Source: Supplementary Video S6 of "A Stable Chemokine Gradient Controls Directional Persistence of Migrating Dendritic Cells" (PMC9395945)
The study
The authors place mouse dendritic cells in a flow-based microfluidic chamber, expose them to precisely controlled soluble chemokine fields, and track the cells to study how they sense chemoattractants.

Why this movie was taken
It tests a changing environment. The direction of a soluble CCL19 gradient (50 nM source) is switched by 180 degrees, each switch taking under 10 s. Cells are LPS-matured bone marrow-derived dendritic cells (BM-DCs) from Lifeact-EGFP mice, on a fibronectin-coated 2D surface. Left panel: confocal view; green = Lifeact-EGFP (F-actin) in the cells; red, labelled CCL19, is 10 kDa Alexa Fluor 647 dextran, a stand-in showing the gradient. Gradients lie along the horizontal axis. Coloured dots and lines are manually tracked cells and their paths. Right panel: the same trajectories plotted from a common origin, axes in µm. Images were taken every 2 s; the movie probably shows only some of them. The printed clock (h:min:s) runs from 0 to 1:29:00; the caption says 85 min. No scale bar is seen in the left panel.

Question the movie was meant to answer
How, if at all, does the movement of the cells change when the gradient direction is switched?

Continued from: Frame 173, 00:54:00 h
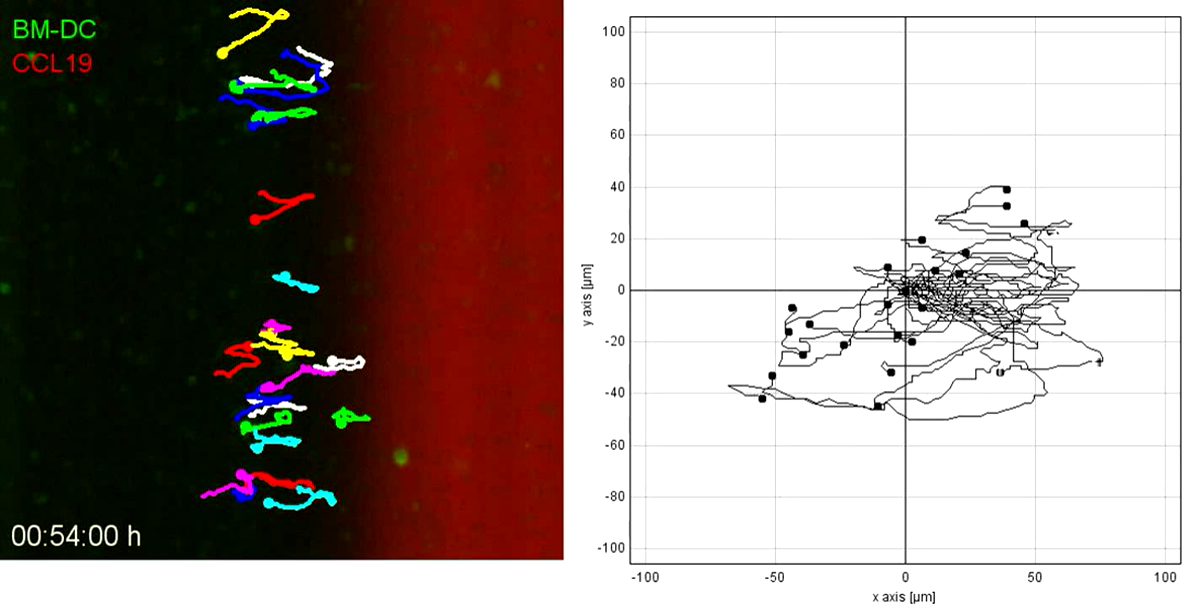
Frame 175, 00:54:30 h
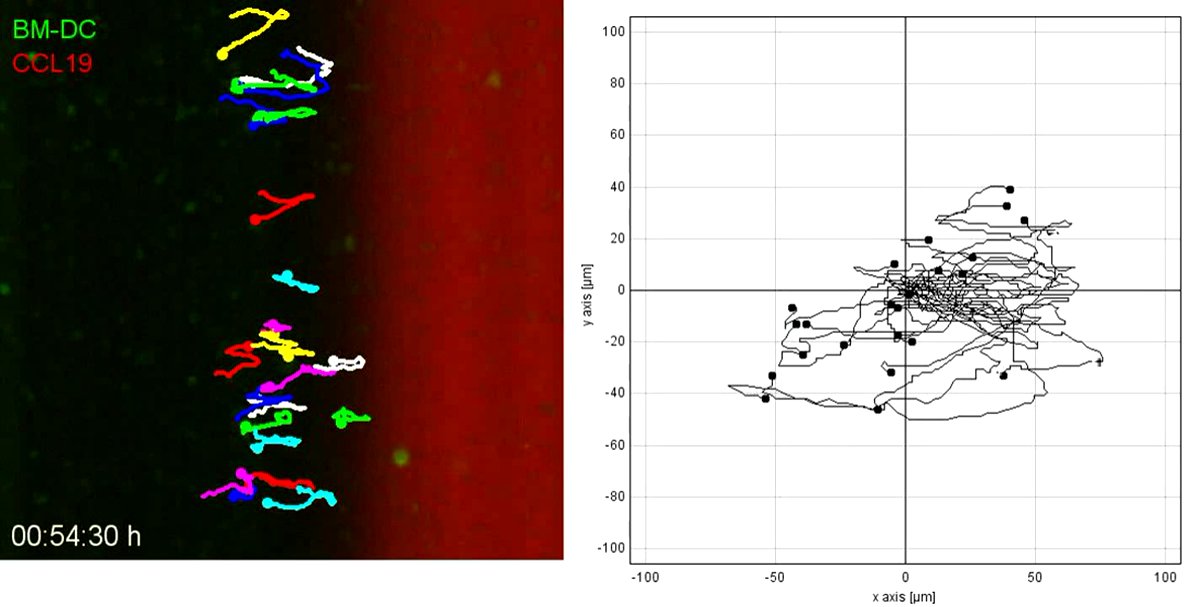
The second reversal is becoming more general: most of the dendritic cells that move in these 30 seconds now move toward the new CCL19 source. About five cells gain 2 to 3 µm that way, and several others gain about 1 µm. The cell that had advanced furthest creeps roughly 1 µm back up-gradient, much slower than in its earlier run. Individual steps are close to tracking error, but their shared direction suggests that front-rear polarity is being rebuilt across more of the population. As after the first switch, the turn started within about two minutes but has taken five to six to spread this widely.

Other far-advanced cells barely move, which fits a pause between dismantling one front and establishing another. The dextran edge does not move, so a change in the cue cannot account for the growing agreement between cells.

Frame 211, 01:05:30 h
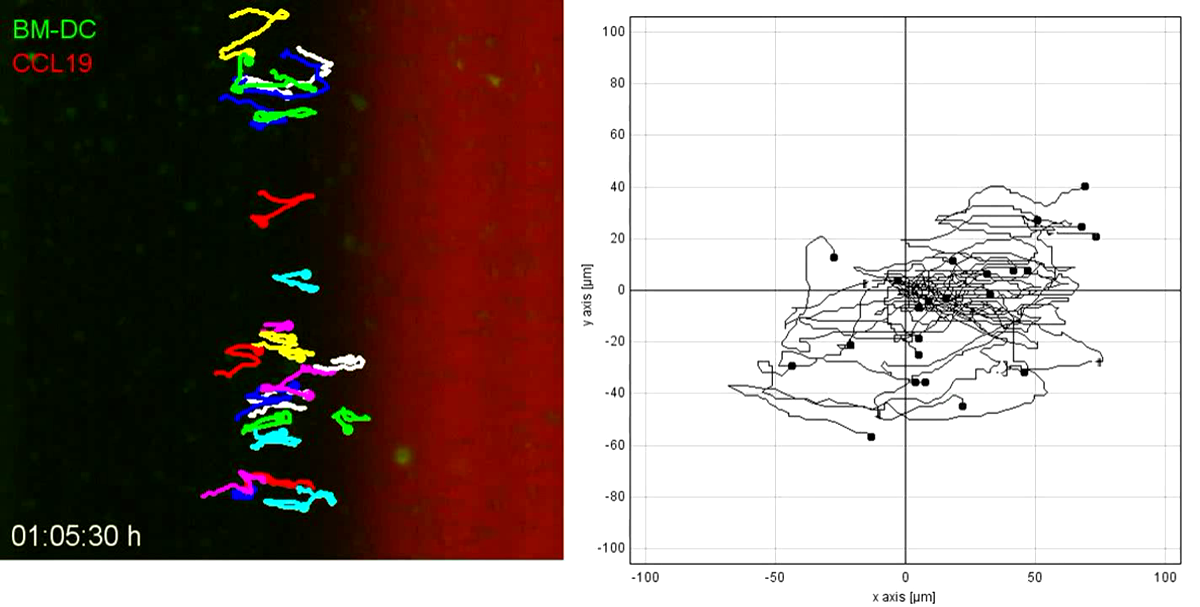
The dendritic cells have completed most of their second reversal and now run toward the restored CCL19 source. Tracks ending on the old-source side of their starting lines fall from about a dozen to about five, while three lie roughly 70 µm the other way. The dextran boundary stays nearly fixed, so repeated CCR7 stimulation has not prevented cells from rebuilding polarity a third time. The run is fastest between about 01:00:00 and 01:02:00, more than ten minutes after the switch, when the cells average roughly 3 µm per minute.

The former leader retraces about 40 µm, fastest after 01:00:00 at roughly 5 µm per minute. Another cell barely moves until then, before covering more than 20 µm in two to three minutes, suggesting that polarity forms fairly abruptly once one actin front wins.

Exceptions remain. One distant cell holds out or edges the old way until about 01:00:00, eleven minutes after the switch, then returns about 13 µm; another is nearly stalled. A third runs some 25 µm straight along the boundary in about two minutes, ending beside a neighbour, before bending up-gradient. That is about 12 µm per minute, faster than anything else nearby, so it may be a genuine contact-directed dash, but a manual track slipping onto the neighbour would look the same.

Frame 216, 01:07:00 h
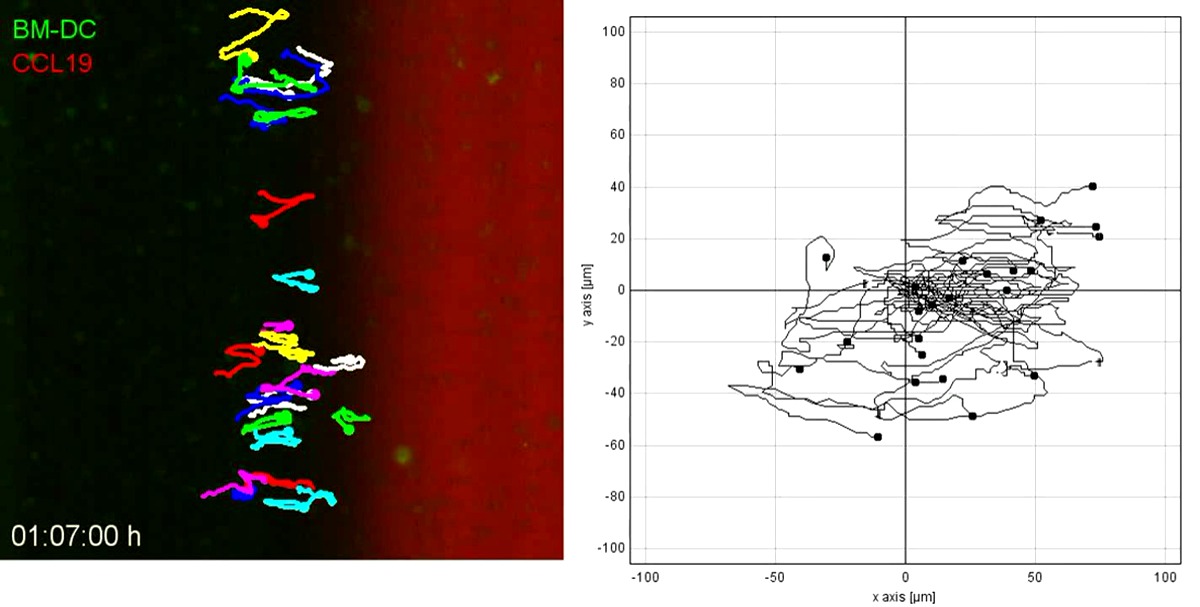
The dendritic cells keep running toward the restored CCL19 source, now roughly 18 minutes after the switch, so the third polarity is stable, though progress is stop-and-go. About ten cells gain 2 to 6 µm in 90 seconds, the fastest at about 4 µm per minute, while roughly as many shift by 1 µm or less. The three most advanced cells still climb, gaining about 2 to 5 µm. The dextran boundary is steady, so pausing probably reflects each cell's own cycle of protrusion, adhesion and rear contraction rather than a changed cue.

The former leader adds only about 3 µm, slower than its recent run. The cell that had run along the boundary loses its up-gradient bend: it steps back about 6 µm, then retraces most of that sideways, ending about 3 µm down-gradient. The earlier bend was therefore not a lasting correction. Competing protrusions or contact with its neighbour could pull it both ways, although a tracking jump may exaggerate the step.

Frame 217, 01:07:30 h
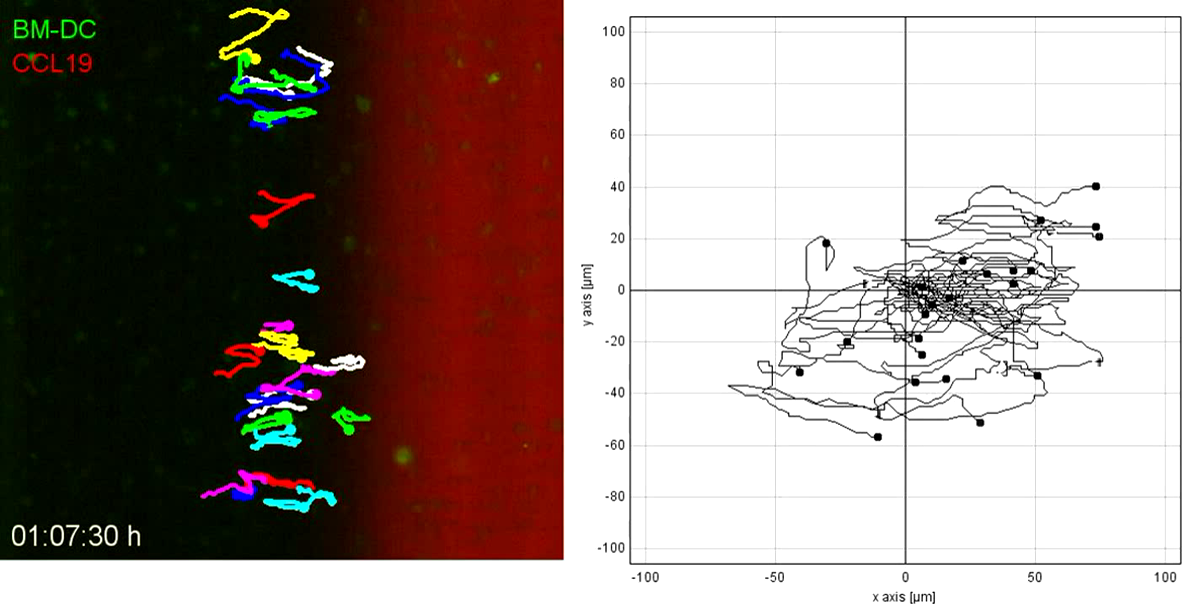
The dendritic cells hold their third polarity and advance slowly, with only part of the group moving in these 30 seconds. About five cells gain roughly 2 to 3 µm toward the CCL19 source, while most others shift by 1 µm or less. Single steps are near tracking error, but no clear down-gradient step balances them, so the cells probably still share a bias. The three most advanced cells nearly stall, in keeping with stop-and-go crawling, although a weakening directional signal near the stream is also possible. The dextran boundary looks essentially unchanged.

The exception is again the cell that had run along the boundary. It moves another 5 µm or so sideways, toward its neighbour, with almost no up-gradient gain. Its motility machinery clearly works, but its front is not being steered by the gradient. The repeated approach makes contact or a neighbour-derived cue plausible, though a back-and-forth tracking error remains possible.

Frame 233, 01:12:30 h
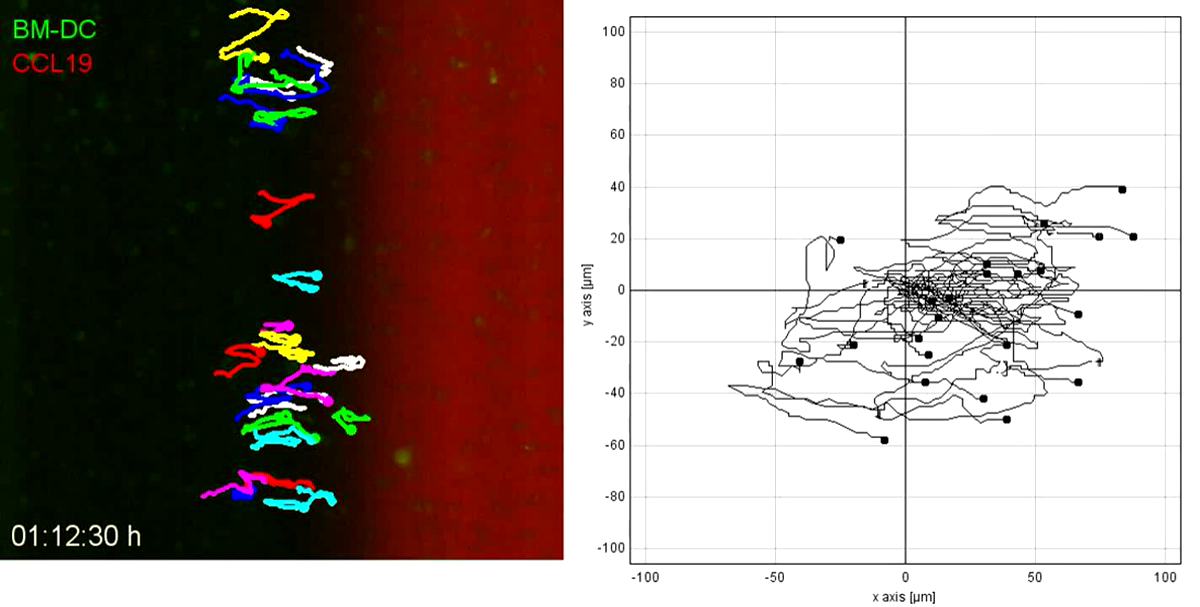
The dendritic cells hold their third polarity about 23 minutes after the switch, and several start new runs toward the CCL19 source. About eight gain roughly 9 µm or more in five minutes, while about ten shift by 3 µm or less. The clearest run covers some 24 µm at about 5 µm per minute. Another cell, slow at first, advances about 15 to 20 µm, mostly after 01:10:00, crossing its neighbour's track. No cell makes a clear down-gradient run.

Two of the three most advanced cells also move again: one climbs fairly steadily by 10 µm, the other waits until after 01:10:00 and then gains about 12 µm, while the third stays stalled. With the dextran boundary steady, this favours stop-and-go crawling over a fading cue near the stream, probably set by each cell's cycle of actin protrusion, adhesion and rear contraction.

The cell that ran along the boundary turns up-gradient for about 5 µm by 01:09:00, then stops, so my view that its front was not being steered was too strong.

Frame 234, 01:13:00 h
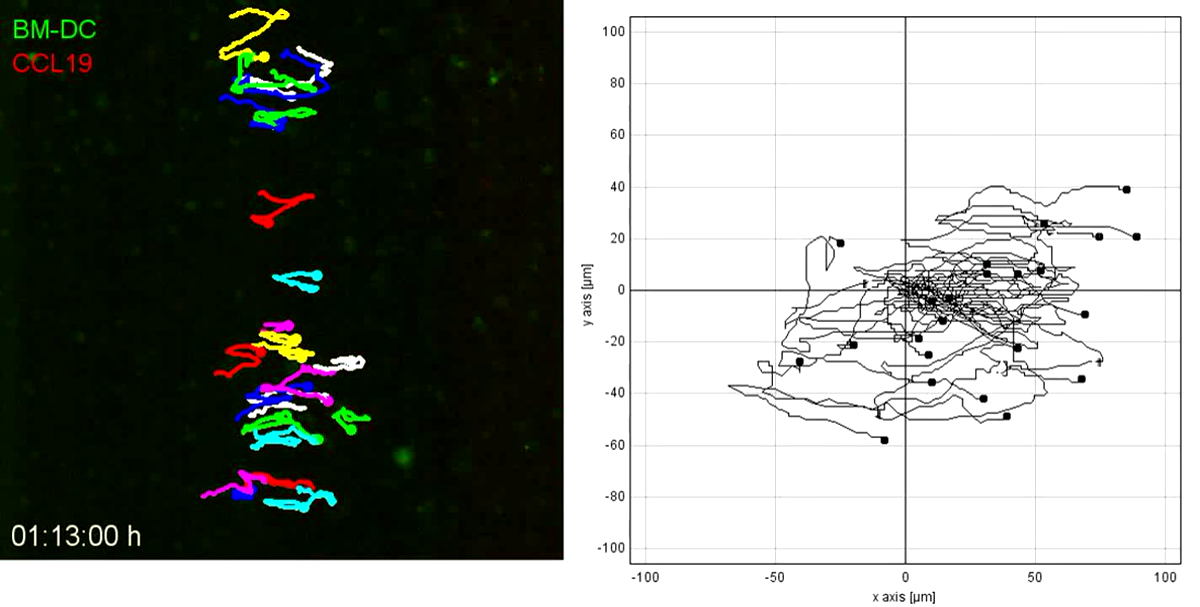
The dendritic cells have abruptly lost their CCL19 source, yet those that move keep to their third polarity. The dextran-rich stream disappears within these 30 seconds, leaving only a faint trace on its own far side, and no stream has appeared on the opposite side. At both earlier switches the new stream was already visible in the first frame after the change, so this looks like withdrawal of the cue rather than a third reversal, although one frame cannot settle it. The cells face loss of signal rather than an opposing gradient.

About six cells gain another 2 to 4 µm toward the former source, including two of the three most advanced, while most others barely move. None clearly turns back. Each step is near tracking error and some may predate the change, but the shared direction matches the persistence after both earlier switches. Existing actin fronts and contractile rears, or CCR7 signalling that has not yet decayed, could sustain it.

The Lifeact-positive cells that lay within the rich stream stay in place as the dextran clears, again supporting firm attachment.

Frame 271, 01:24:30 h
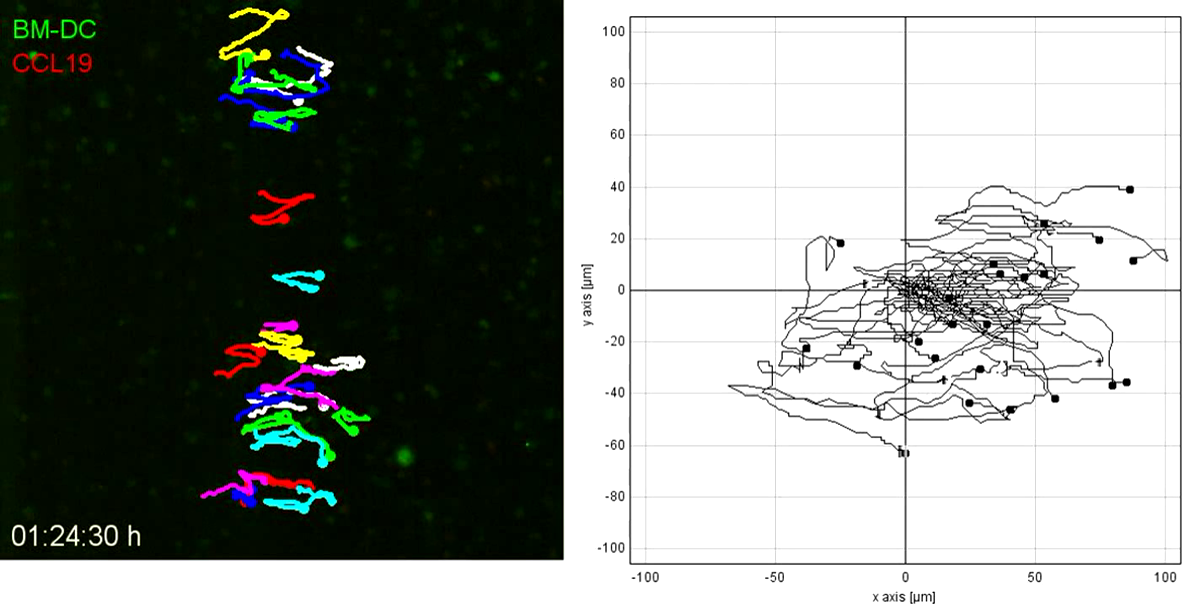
The dendritic cells lose their common run once the CCL19 cue goes, and they do not reverse together. No dextran stream returns on either side for over 11 minutes, so the source has been withdrawn rather than moved. The net drift toward the former source, about 1 µm per minute before, falls to roughly half that over the next four to five minutes and is near zero after about 01:18:00.

Persistence varies. One of the three most advanced cells covers about 15 µm by 01:15:30, at some 6 µm per minute, pauses, and after about 01:17:00 drifts back about 13 µm. Another, close behind, curves sideways for some 25 µm, while a third keeps its old heading for about 17 µm, until about 01:20:30, and stalls. A few others advance 8 to 20 µm, one of them then retreating about 15 µm, but roughly half hardly move, and by the end nearly all have slowed.

After both switches, average motion had changed sign within about two minutes; its failure to do so here suggests that the opposing cue, not just loss of the old one, redirects polarity. Existing fronts can probably outlast CCR7 input for minutes, but then wander or collapse, though invisible dextran cannot exclude residual CCL19.

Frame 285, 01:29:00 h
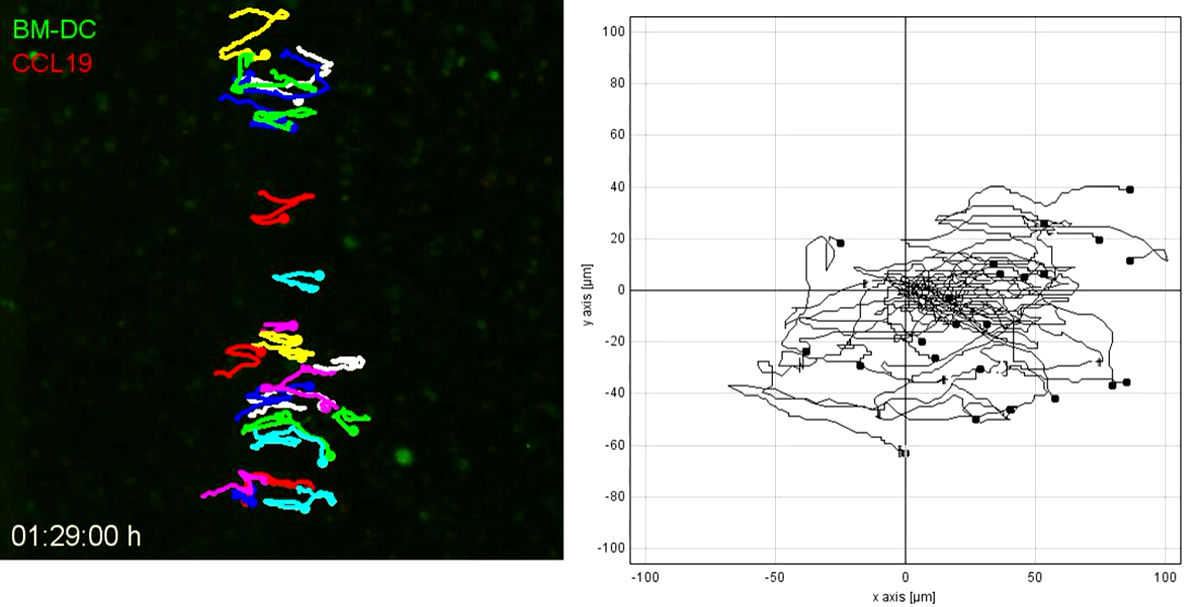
The dendritic cells have almost stopped crawling, 16 minutes after losing their CCL19 source. Over these 4.5 minutes nearly every track end shifts by 2 µm or less, within tracking error. One cell creeps back about 3 µm, then after 01:27:00 steps roughly 7 µm diagonally and halts. It can still move, but without sustained polarity. No dextran stream has returned.

Motility has therefore faded along with direction, probably because CCR7 input no longer feeds Rac-driven actin growth once the old fronts have run down. Late fatigue is a weaker explanation: in a companion movie of this study, cells that lost their chemokine stream after only about 30 minutes also stopped within about five. Light damage, firmer adhesion or tracks that simply end are not excluded by the stillness alone, and Lifeact is too faint here to show whether any front survives.

Across the movie, both reversals briefly left the old polarity running, then turned the average motion within about two minutes and most cells within about four to six, with stragglers taking longer. Removing the cue produced no such turn. The cells thus repeatedly rebuild polarity toward a relocated source, and appear to need a continuing chemokine cue to keep crawling.

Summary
Mature dendritic cells sense CCL19 through CCR7. From other work, uneven CCR7-Gi signalling favours Rac-driven actin at the cell front, while RhoA and myosin II contract the rear. Here the cells jittered for about 4 to 5 minutes, while the dextran edge was still settling, then crawled up-gradient, the faster ones at about 4 to 6 µm per minute, so most lay up-gradient of their starts by 00:20:30. The dextran-reported source changed sides by 00:21:00 and reached the cells within a further minute. They kept their old course briefly; average motion reversed about two minutes after the switch, and most cells had turned by about six. By 00:44:00 about half had passed their starting line toward the new source. The source returned by 00:49:00, its edge settling some 20 µm farther from the cells than at first. Average motion again turned within about two minutes, but unevenly: nearly half of the cells had turned by 00:54:00 and most by 01:05:30, so repeated exposure did not block another directed run. After the dextran stream vanished by 01:13:00, cells showed no shared reversal; some continued or wandered, and nearly all had stopped by 01:29:00. Lifeact was too poorly resolved to show fronts being dismantled or rebuilt.

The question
The movie answers clearly that movement changes: after each 180-degree switch, most tracked cells reverse and migrate toward the relocated CCL19 source. The turn isn't immediate. Frames at 00:21:00 to 00:21:30 and 00:49:00 to 00:49:30 show the old heading persisting, while 00:32:30 and 00:44:00 show the first reversal, and 00:54:00 to 01:07:30 the second. A few cells stall, turn late or wander, and two had already turned down-gradient before the second switch. Differing cell speeds, and cells that keep their places as the streams swap, argue against passive drift. This movie has no unswitched control, but in a companion movie (Supplementary Video 4) cells in a constant gradient kept advancing for over 45 minutes without any shared reversal. How cells reverse is only partly answered, because tracks cannot separate steering an existing front from exchanging front and rear.

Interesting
First, cue removal stopped cells without reversing them. An opposing gradient may be needed to redirect polarity, and a continuing cue to sustain motility. I'm fairly confident, because companion movies agree: cells that lost their stream after about 30 minutes stopped within about five (Video 3), and a single cell withdrew its actin-rich front within minutes (Video 5). When dextran instead spread evenly over the cells (Video 4), their advance stopped while some undirected movement went on, so chemokine without a gradient does not seem enough to direct them. Remove CCL19 early, restore it later, and compare with uniform CCL19.

Second, average motion turned about two minutes after each switch, yet the turn took four to six minutes or more to spread. The response may be quick in some cells and held back in others by a firm rear; in neutrophil-like cells myosin II at the rear suppresses new receptor input (PMC8595366). Confidence is moderate for the timing and low for the cause, since the gradient's own arrival and final position differed between switches. Image Rac and RhoA sensors at high resolution, varying dose and switching interval, with and without myosin II inhibition.

Third, cells under a similar field differed: one held out until about 11 minutes after the second switch, while others turned early, and cells stalled both far from the stream and at its edge. Polarity stability, CCR7 abundance or local dose may differ. The variation is clear, its cause uncertain. Measure surface CCR7 and local dextran alongside each cell's reversal time.

